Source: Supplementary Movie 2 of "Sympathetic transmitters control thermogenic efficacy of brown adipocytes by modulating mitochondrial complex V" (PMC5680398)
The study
The authors culture brown adipocytes from the interscapular brown fat of 3- to 4-week-old male C57BL/6J mice, image them live at 3-8 days in vitro, and test how sympathetic transmitters act on their mitochondria and heat production.

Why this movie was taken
It gives the raw two-channel data behind a ratio (thermal) movie of cells treated with 0.1 µM norepinephrine (NE). The same field is shown twice, side by side. Left, red: RhB-ME, a temperature-sensitive dye used for mitochondrial thermometry. Right, green: Rh800, a temperature-insensitive mitochondrial marker and sensor of mitochondrial membrane potential. The Rh800/RhB-ME ratio is the thermal readout; neither panel alone shows temperature. Confocal, 40x objective; the methods give one image every 30 s. The printed clock runs from -5.0 to 45.0 min; the methods place the injection as early as the 11th recorded frame, which would be about 0 min. The label "NE" marks treatment. Scale bar 20 µm.

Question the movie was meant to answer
How does the signal of each dye in individual cells behave before and after NE, and how do the cells compare with one another?

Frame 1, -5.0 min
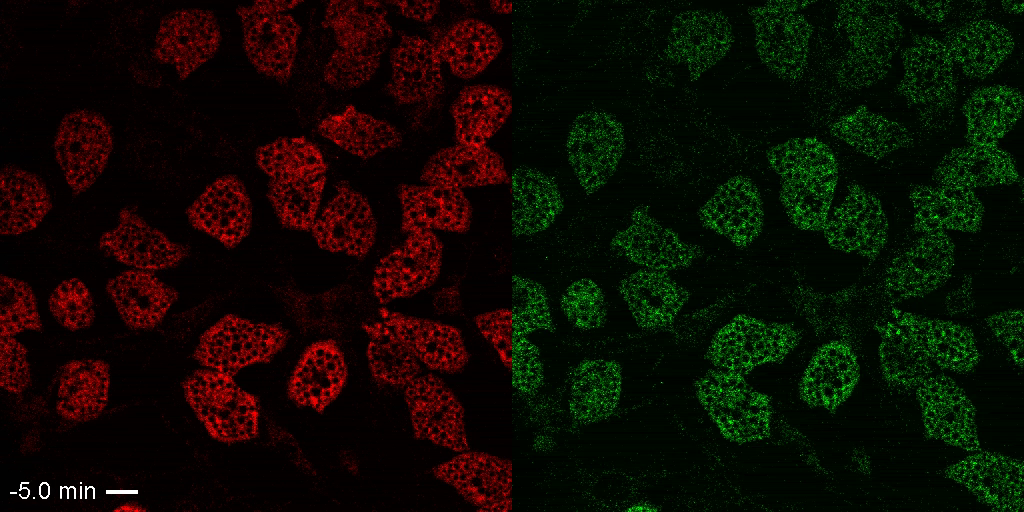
These brown adipocytes are at rest, five minutes before norepinephrine, with polarised mitochondria and stored fat still in place. Each cell is packed with mitochondria that hold both RhB-ME and Rh800, and the many round unstained holes between them are most likely lipid droplets, the multilocular fuel store typical of brown fat; a larger gap in some cells may be the nucleus. The dimly stained, spread cells between them are probably stromal cells or preadipocytes with fewer mitochondria.

From other work, norepinephrine acts mainly through β3-adrenergic receptors, raising cAMP and activating PKA, which drives lipolysis. The freed fatty acids both fuel respiration and activate UCP1, which lets protons back across the inner membrane without making ATP, so the energy of the gradient leaves as heat and membrane potential can fall. Warming should dim RhB-ME, whereas Rh800 should fall if mitochondria depolarise and release it. Loss of potential might also release RhB-ME, which is why the ratio is needed.

The adipocytes already differ in dye signal and droplet size, and these differences appear broadly similar for both dyes, so they probably reflect mitochondrial content, dye loading or focal plane as much as potential. One frame cannot show whether this baseline is steady, or which cells will respond.

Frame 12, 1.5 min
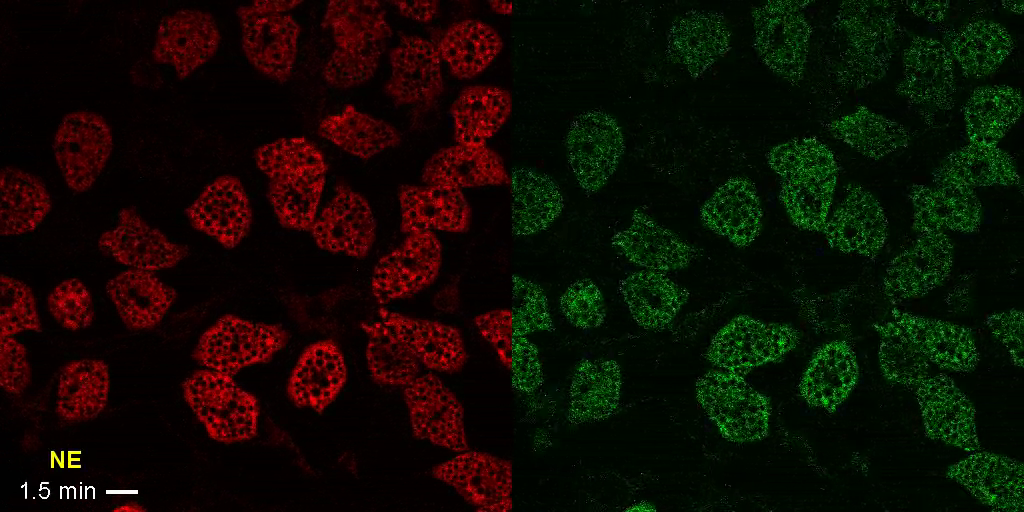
The brown adipocytes show almost no mitochondrial response about 90 seconds after norepinephrine. Both dyes remain in the mitochondria around the droplets, so no cell has lost its membrane potential, and the bright and dim adipocytes keep much the same ranking as before treatment. At most there is a first slight gain, averaging about 5% for RhB-ME and 2% for Rh800. The lipid droplets are also still there, with no obvious shrinkage.

The resting baseline was steady: over the five minutes before norepinephrine both dyes stayed within a few percent in each adipocyte, without the progressive loss that bleaching would give. The slightly smoother mitochondrial texture arose before norepinephrine without a loss of signal, so it is not a response.

A delay is plausible: in other work cAMP rises within seconds to a minute or so, but PKA must still activate lipolysis, and fatty acids must build up before UCP1 conducts enough protons to lower the potential. The adipocytes are probably in that signalling phase now, which neither dye reports. A small temperature change could still be hidden in the ratio.

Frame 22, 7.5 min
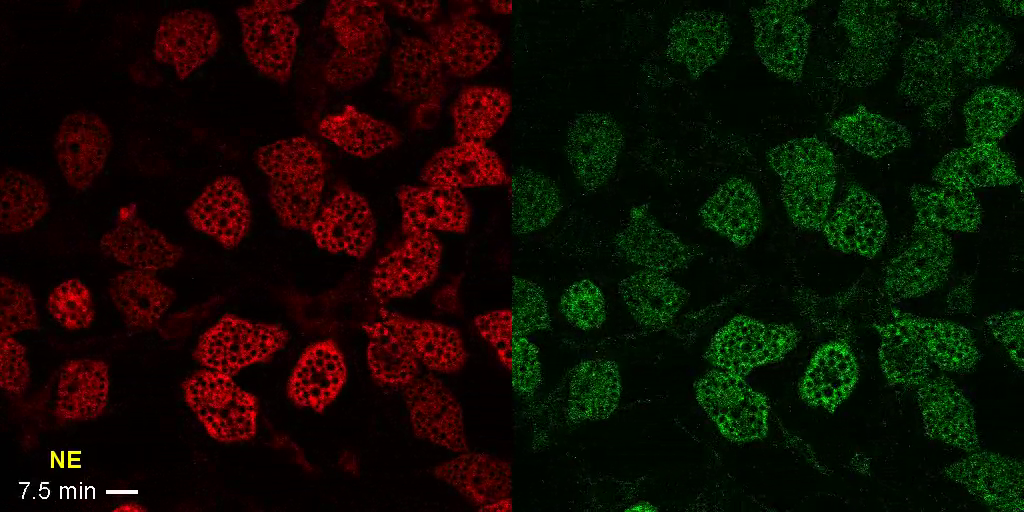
The brown adipocytes have responded in two phases. First, from about 1.5 min, the mitochondria of all of them gain both dyes, on average about 15% by 4.5 min. Warming would dim RhB-ME, so this rise is not heat; a more negative membrane potential could draw in more dye, as reported in some adrenergically stimulated brown adipocytes (PMC9449420), but continued dye loading or disturbance at injection could contribute.

Then individual cells turn. Between about 3 and 6 min the oval cell, the two upper left-edge cells, the upper members of the central cluster and several in the upper and lower right groups peak and begin losing dye, while close neighbours keep brightening. The oval cell has only fallen back near its resting level; others are already below it. RhB-ME drops faster than Rh800, as expected if fatty acids open UCP1, adding heat to a partial loss of potential. In other work depolarisation began about 3.6 min after norepinephrine plus palmitate (PMC3983686). The uneven onset may reflect β3-receptor or UCP1 content.

No cell loses its mitochondrial staining, and droplets remain abundant. Thin stromal cells brighten too, by dye uptake or a small focus change, but focus alone would not easily move neighbouring adipocytes in opposite directions.

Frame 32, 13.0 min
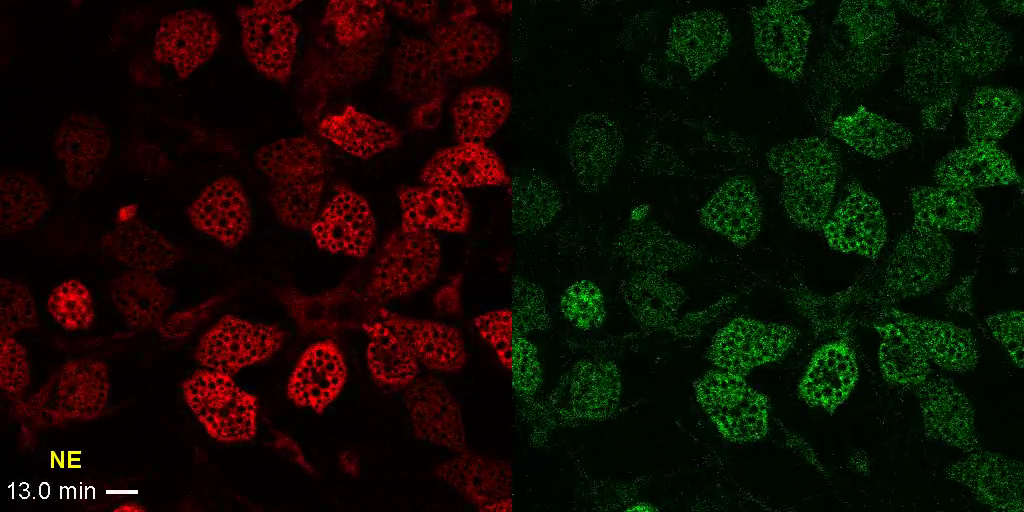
The adipocytes are diverging into two groups, with responses starting cell by cell rather than together. The oval cell, the upper left-edge cells and the upper members of the central cluster continue to lose RhB-ME. The adipocyte just right of centre, which peaked near 7.5 min, joins them and drops below its resting level by about 13 min. The isolated lower-left cell turns at about 10.5 min, and the upper cell of the lower-centre touching pair has just passed its peak. Other adipocytes do not merely hold but keep gaining both dyes: the lower-right member of the central cluster and the spindle-shaped upper cell reach about 1.5 times rest. That split resembles the depolarising and hyperpolarising populations reported for stimulated brown adipocytes (PMC9449420), though dye uptake could also brighten cells.

Rh800 separates two patterns among faders. In the upper central cluster RhB-ME falls to about 61% of rest but Rh800 only to about 77%, the direction expected for warming. In the oval and right-of-centre cells the two dyes fall more nearly together, so depolarisation as UCP1 leaks protons probably explains more of the loss. Mitochondrial staining persists, so potential has not collapsed.

The staggered onset and opposite changes argue against bleaching. Focus may still contribute: droplets look blurrier in some fading cells and the stromal cells brighten, RhB-ME about doubling in the central one, so apparent droplet shrinkage is not proof of lipolysis.

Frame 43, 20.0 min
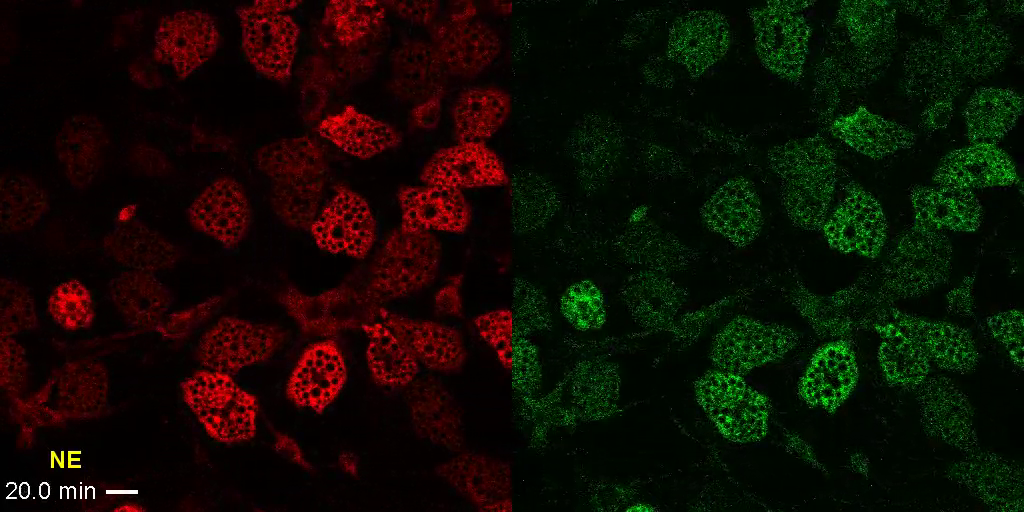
Two further adipocytes join the response late. The upper cell of the touching pair at lower centre, just past its peak at 13 min, steadily loses RhB-ME, much of it by about 16.5 min and then more slowly, ending near its resting level. Its Rh800 also falls, but less, which fits warming plus some loss of potential as fatty acids activate UCP1. The lowest left-edge cell turns at about 14.5 min. The adipocyte touching the first one goes on gaining both dyes, with sharp droplet outlines. Since norepinephrine reaches both, the delay probably lies within the cell, perhaps in receptor number, lipolysis rate or UCP1 content.

That contrast also weakens focus drift or bleaching as the main explanation here, because the fading cell's droplets remain well resolved.

Earlier responders do not recover: the oval and lower-left cells lose more of both dyes, consistent with sustained, deepening depolarisation, though thin stromal cells go on brightening, so focus could contribute there. About two-thirds of the adipocytes have now faded from their peak. Droplets persist even in faded cells, so mitochondria are responding well before the fat store is exhausted.

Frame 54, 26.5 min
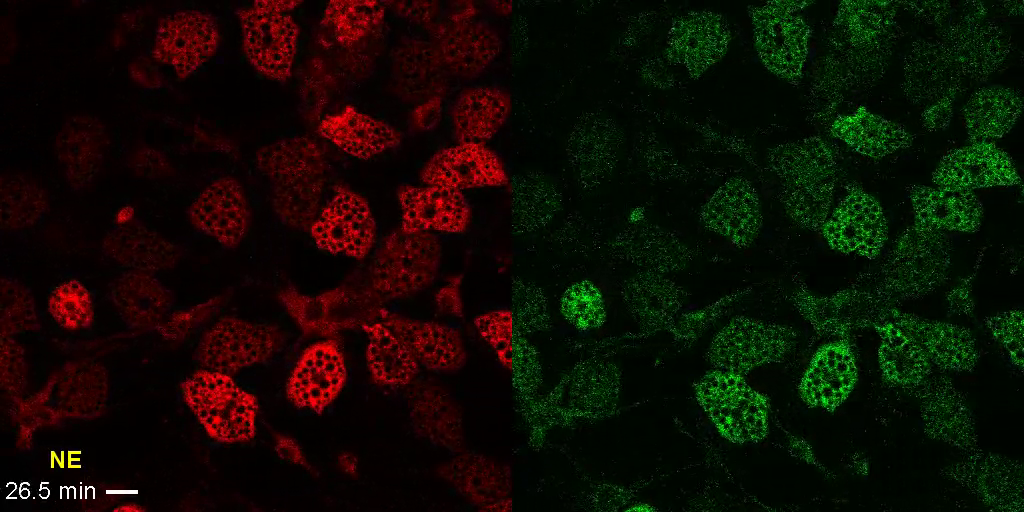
The brown adipocytes have largely settled into two sustained states, with no abrupt new responder. Those that had already faded stay faded: the right-of-centre cell is flat, while the upper cell of the lower-centre touching pair still loses some of both dyes, more slowly than before. Their mitochondria are probably near a new steady state, where continued fatty-acid supply keeps UCP1 open and respiration offsets much of the proton leak, so potential is lowered but not lost. Residual Rh800 in these cells supports this.

The bright adipocytes, about a dozen of 31, still hold or slowly gain both dyes more than 26 minutes after norepinephrine. The lower cell of that pair is about 1.4 times its resting level in both. They may be weakly responsive or merely slow; nothing yet tells these apart. The isolated adipocyte left of centre is intermediate: it peaked near 6 min and is losing both dyes gradually, Rh800 a little less, which could be mild warming with slight depolarisation. Bleaching is unlikely, because its neighbours brighten under the same light.

The central stromal cell gains about a fifth more RhB-ME around unstained, probable nuclei, by dye uptake or slight focus drift. Droplets remain plentiful, without convincing shrinkage.

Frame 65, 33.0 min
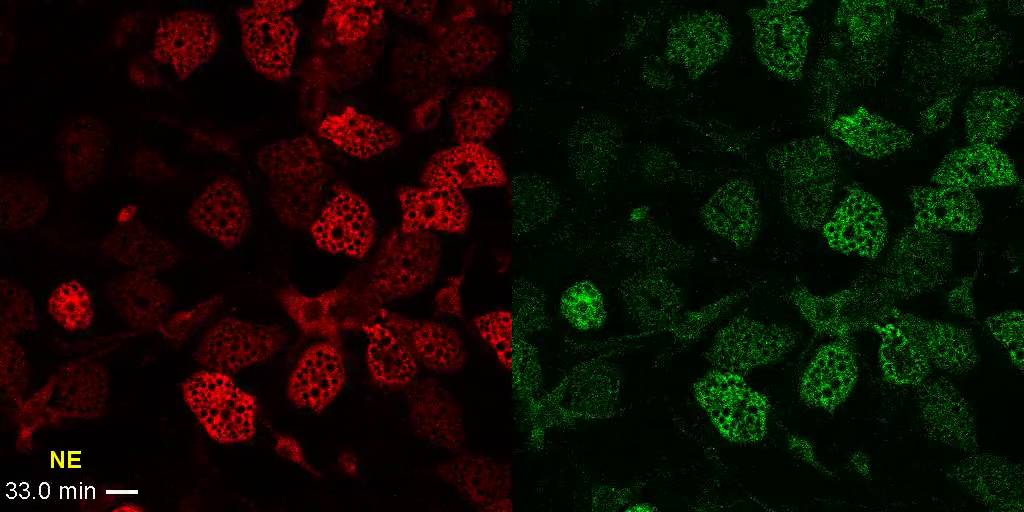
A late adipocyte now responds. The cell just below the central stromal cell, still brightening through 26.5 min, gains RhB-ME a little faster in its last minutes, peaks at about 28 min and then loses nearly 30% of it by 33 min. Its Rh800 falls by roughly a sixth over the same minutes. A larger fall in RhB-ME is the direction expected for warming, added to some loss of potential as UCP1 conducts. Its droplets stay sharply outlined and neighbouring bright adipocytes hold or gain signal, arguing against focus drift or bleaching as the main cause.

At least this one bright cell was slow rather than unresponsive. Its fairly steep decline after nearly half an hour suggests a threshold, perhaps fatty acids finally overcoming nucleotide inhibition of UCP1, the accepted route of its activation (PMC7076073), although delayed mitochondrial failure is possible.

The lower cell of the touching pair still holds both dyes, and earlier responders stay dim without clear recovery. The central stromal cell gains RhB-ME again, by about a fifth, perhaps by taking up released dye.

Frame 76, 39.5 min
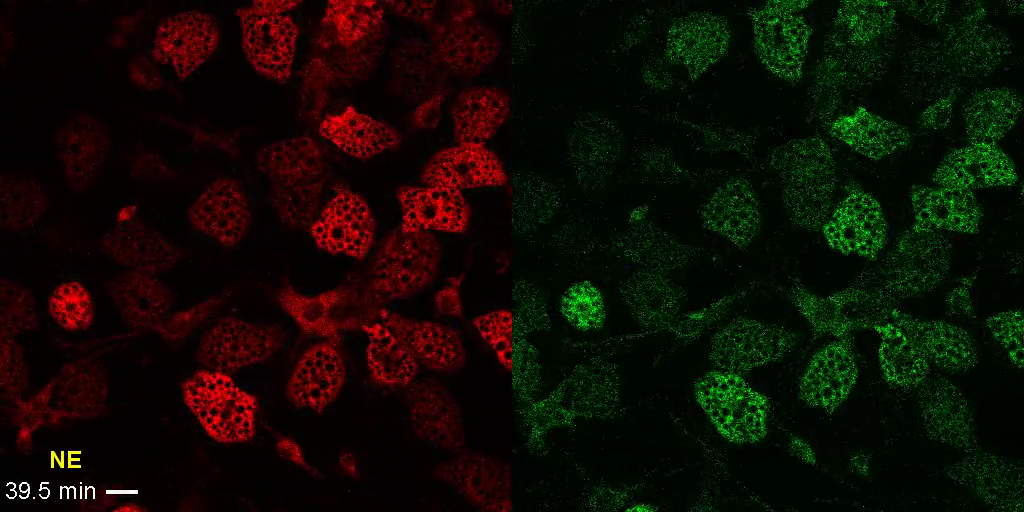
The adipocytes mostly hold the states they had reached, with no abrupt new responder. The late responder below the central stromal cell keeps losing both dyes, but more slowly than before 33 min. Its mitochondria still hold both, so this looks more like an approach to a new, partly depolarised steady state, with respiration offsetting the UCP1 leak, than the mitochondrial failure I raised earlier.

A few early responders begin to regain a little RhB-ME, including the right-of-centre and oval cells, without an equal gain in Rh800; in the oval cell Rh800 does not rise at all. That is the direction expected if their heating is easing while the potential stays low, but the change is small. Droplets look sharper in the right-of-centre cell, so a small focus change could contribute, and they show that much of its fat remains.

The curved adipocyte to the right of the late responder holds both dyes. The bright lower-right member of the central cluster gains both noticeably, to about 1.85 times rest, and the lower cell of the touching pair also retains them near 40 min, so cells given the same norepinephrine remain strikingly unequal.

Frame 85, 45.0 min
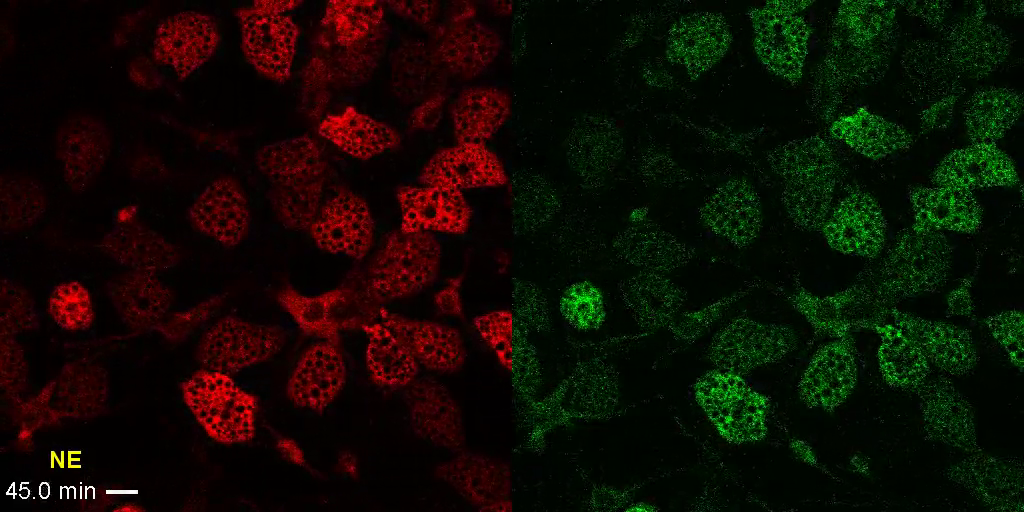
Even after 40 minutes of norepinephrine, another adipocyte switches state. The bright cell touching the long-faded upper members of the central cluster brightens in both dyes to about twice its resting level at about 41.5 min, then loses about a quarter of its RhB-ME by the last frame. Its Rh800 falls about half as much, so warming is likely, probably with some loss of potential as UCP1 starts to conduct. Its droplets stay outlined and the bright pair nearby keeps its RhB-ME, which makes focus drift or bleaching an unlikely main cause. Late dye toxicity remains possible.

Its climb steepens just before the fall. A brief hyperpolarisation before UCP1 opens, or self-quenched dye regaining brightness as it leaves the mitochondria, could each explain that surge. The long wait strengthens the threshold idea, and means a bright cell cannot be called a non-responder, only one that has not responded yet. About a third of the adipocytes, including the lower cell of the lower-centre touching pair, are still in that group.

Most earlier responders remain dim, and the late responder below the central stromal cell changes little. The right-of-centre and oval cells regain more RhB-ME than Rh800, perhaps because heating is easing, though focus could contribute. Abundant droplets show that fuel is far from exhausted. Actual heating still has to be read from the ratio.

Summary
Brown adipocytes turn stored fat into heat. In other work, norepinephrine drives cAMP/PKA lipolysis, and the fatty acids both fuel respiration and activate UCP1, whose proton leak releases heat and can lower membrane potential. At rest (-5 min), these adipocytes held both dyes steadily in mitochondria packed around many lipid droplets. Norepinephrine, at about 0 min, caused almost no change by 1.5 min. All 31 measured adipocytes then gained both dyes, by about 15% on average at 4.5 min. About half turned within 3-6 min and began to fade, including the oval and upper left-edge cells. Others followed singly: the right-of-centre cell (7.5 min), the lower-left cell (10.5 min), the upper cell of the lower-centre touching pair (11.5 min), the lowest left-edge cell (14.5 min), the cell below the central stromal cell (28 min) and a central-cluster cell (41.5 min). Rh800 fell too, at first less than RhB-ME, consistent with warming plus partial depolarisation through UCP1. Most faded cells stayed dim but kept stained mitochondria, suggesting a sustained new state rather than collapse. Ten never faded and ended about 1.4-2 times brighter in both dyes. Droplets remained abundant.

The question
Before norepinephrine, both dyes were steady. Afterwards each adipocyte first brightened in both, then 21 of 31 switched, at very different times, to a gradual loss, many ending at 45-70% of their resting RhB-ME. The remaining ten kept brightening or plateaued high, including the lower cell of the touching pair and the small round cell at left. In faders RhB-ME fell ahead of Rh800 for 5-15 min; later the two often converged, and a few cells, such as the oval and right-of-centre ones, regained some RhB-ME. Compare 4.5 and 13 min for early responders, 20 min for contrasting neighbours, and 26.5, 33 and 45 min for late ones. The movie answers clearly that cells differ, less surely why: Rh800 is noisy, focus may shift slightly, and no vehicle control is shown. Heat needs the ratio; in the companion ratio movie of this field it rises in many fading cells but little in the right-of-centre cell. In similar experiments only about 59% of adipocytes warmed with 0.1 µM norepinephrine (PMC5719795).

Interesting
First, some adipocytes keep brightening for 28-41 min, then fade within minutes, even beside cells in another state. Several also brighten faster just before fading, RhB-ME usually more than Rh800. This could mean a cell-intrinsic threshold, perhaps fatty acids overcoming nucleotide inhibition of UCP1, with brief hyperpolarisation or dye unquenching before it. The delays are clear; the mechanism is a guess, and late dye toxicity is possible. Test with single-cell traces, a cAMP sensor, UCP1-null cells, lipolysis inhibitors, lower dye doses and vehicle.

Second, thin stromal cells gain both dyes as adipocytes fade, RhB-ME about five-fold in the central one and Rh800 less. They may take up released dye, or hyperpolarise; focus drift could contribute, though the companion transmitted-light view shows no focus jump. I am confident of the brightening, unsure of its cause. Test with z-stacks, stromal-only cultures and local FCCP on them.

Third, the non-fading adipocytes, such as the spindle-shaped upper cell, brighten in both dyes. This might be hyperpolarisation: norepinephrine is reported to make one population hyperpolarise, possibly because complex V runs backwards and pumps protons (PMC9449420). Dye uptake is the alternative; confidence is moderate to low. Test with oligomycin and vehicle, then UCP1 and β3-receptor staining of the same cells.

